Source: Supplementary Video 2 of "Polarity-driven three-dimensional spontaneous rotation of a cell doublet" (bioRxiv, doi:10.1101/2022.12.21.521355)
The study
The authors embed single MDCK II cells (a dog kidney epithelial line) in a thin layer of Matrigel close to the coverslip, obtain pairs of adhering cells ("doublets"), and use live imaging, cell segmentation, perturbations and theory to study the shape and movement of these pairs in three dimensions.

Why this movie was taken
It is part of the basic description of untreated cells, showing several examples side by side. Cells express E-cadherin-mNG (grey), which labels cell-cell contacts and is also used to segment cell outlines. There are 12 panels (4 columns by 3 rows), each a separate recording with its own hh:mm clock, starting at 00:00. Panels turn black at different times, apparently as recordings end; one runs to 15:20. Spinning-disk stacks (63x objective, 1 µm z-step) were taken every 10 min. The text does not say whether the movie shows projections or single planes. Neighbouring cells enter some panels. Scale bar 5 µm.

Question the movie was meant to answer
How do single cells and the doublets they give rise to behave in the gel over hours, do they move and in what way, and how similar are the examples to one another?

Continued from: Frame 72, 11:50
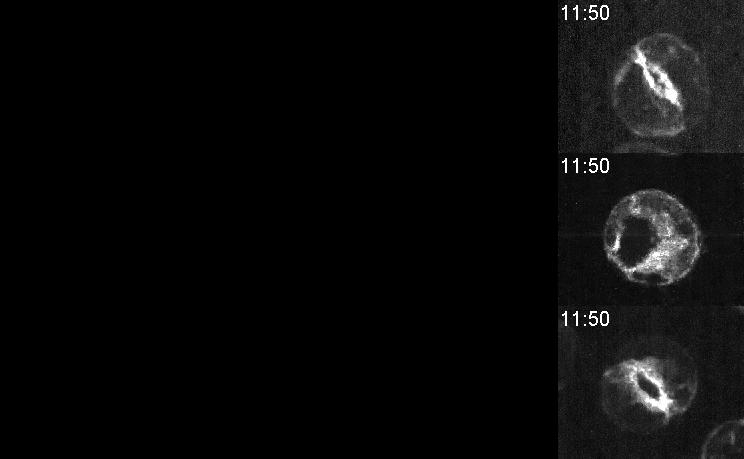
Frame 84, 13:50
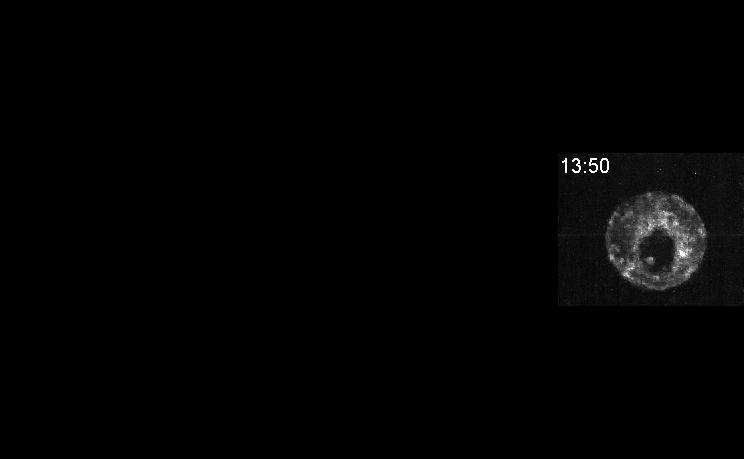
The remaining doublets stay attached and keep rotating. The right-hand middle-row E-cadherin sheet is broad and nearly face-on at 11:50, narrow with hooked arms over one cell at 12:10, a face-on ring by 12:50, tilted and narrow by 13:30, and a broad disc again by 13:50. Continued in one direction, that is roughly one full turn in two hours, though quicker swings could fall between these views.

Its dim gap returns with each face-on view and shrinks to a small opening at 13:30, favouring a lasting E-cadherin-poor patch over a large lumen. Small spots now lie across the gap. They are probably endosomes in a cell above or below it, or scraps of membrane still joined there.

Before its recording ends, the bottom-right contact goes from ring to slim double line at 12:30, back to ring, then to a thin S that is almost a single line at 13:20. Closing up like that favours a flat, rim-enriched contact over a standing cleft. Its steps fit continued anticlockwise turning, but tilt makes the direction uncertain. The top-right contact turns about 20° further clockwise by 12:10, still a double line, then its recording ends.

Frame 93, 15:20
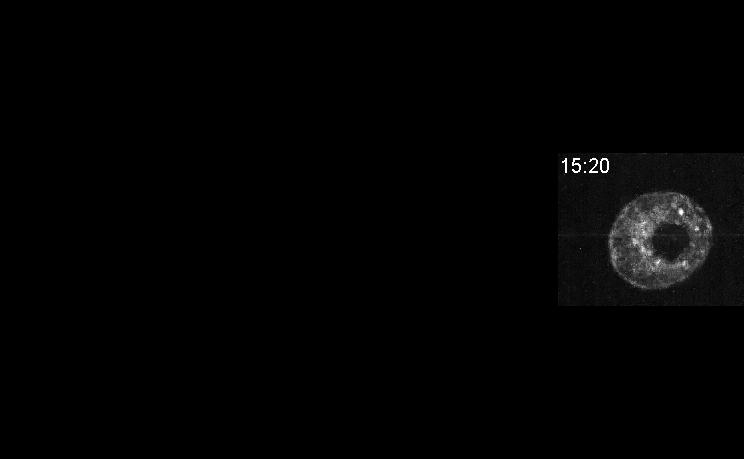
The last doublet recorded, the right-hand middle-row pair, is still attached and rotating 15 hours into its recording. Its E-cadherin contact stays face-on until 14:00, is edge-on at 14:50 and is face-on again by 15:20, about half a turn in 80 min. The off-centre gap lies on one side of the bright edge at 14:40 and on the other at 15:00, which favours turning through edge-on over rocking back.

Edge-on, the sheet is thin and nearly straight, without a bulge, yet the gap reopens to roughly two-fifths of the doublet's width. This pair therefore also supports a flat patch cleared of E-cadherin over a large lumen. Its near-straightness shows that the earlier S and hooks were not fixed, and probably followed changing tension and protrusion.

At 14:50 the spots lie inside the cell bodies, away from the contact, and by 15:20 the gap is nearly clear. Those crossing it earlier were therefore probably endosomes or other vesicles above or below it, not membrane scraps.

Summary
Single MDCK cells, rounded for mitosis at 00:00, all divide between 00:20 and 00:40. Their daughters stay attached: E-cadherin gathers at the new interface by about 01:00, and elongated pairs compact toward a sphere over the next hours as the contact widens. From roughly 02:00 the doublets turn as cohesive units, carrying the contact, cell bodies and internal spots together. Pairs in separate recordings turn in opposite senses, so the drive probably lies within each pair. Myosin is unlabelled here; in the authors' other recordings it clusters where the interface meets the outer surface, and they report that blebbistatin stops rotation.

The contact is a deformable sheet. It bends into S shapes, cups and hooks, then straightens, probably under shifting cortical tension and protrusion. From about 03:00, face-on contacts show a dim centre with E-cadherin around it, and the gap lasts for hours. Several collapse to thin edge-on lines (third bottom-row pair 04:30, second middle-row pair 10:40), favouring a flat patch over a large lumen. The top-right contact stays a double line from 10:10 to 12:10, so a narrow lumen is possible there. Recordings end at different times; the last pair is still attached and turning at 15:20.

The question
The movie answers partly. Single cells are seen only briefly, rounded before division, so their ordinary interphase movement is not shown. Doublets stay joined and rotate in three dimensions with little net displacement, though panels may have been centred on them. Direction can persist: the S-shaped pair turns about 150° anticlockwise from 02:00 to 05:20, the top-left pair nearly one full turn clockwise from 06:50 to 10:40, and the top-right contact about 300° clockwise from 08:00 to 12:10. All pairs divide and adhere, and most visibly rotate. Onset differs, the left-hand middle-row pair starting late, but part of the difference in apparent pace comes from viewing angle: the authors' three-dimensional measurements give a roughly constant rate near 180° per hour after the first 100 min. Tilting and 10 min sampling prevent reliable speeds or axes here.

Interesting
1. E-cadherin is cleared from part of the contact in several pairs, clearly at 07:20 and 15:20. In the authors' other recordings, podocalyxin and F-actin occupy such gaps, so this is probably the apical patch that MDCK pairs build at their first contact before a lumen opens [PMC4822036]. Tension at the rim could also help. I am fairly sure of the layout, moderately of its identity. Podocalyxin imaged with E-cadherin through one rotation would test it.

2. Some contacts are lastingly asymmetric: the top-left pair's loops stay over one cell during turning at 07:20–08:00 and recur until about 11:20. One partner may protrude more or have different tension. Confidence is moderate, because overlap can mimic this. Mosaic membrane and actin labels would show whose membrane it is; laser ablation could compare tension.

3. E-cadherin spikes rise from the left-hand middle-row contact at 10:40 and vanish by 11:00. They could be short-lived protrusions or folds that help drive or resist rotation. Confidence is low, from one clear case. Faster imaging with differently labelled partners and Arp2/3 or Rac inhibition would separate these.

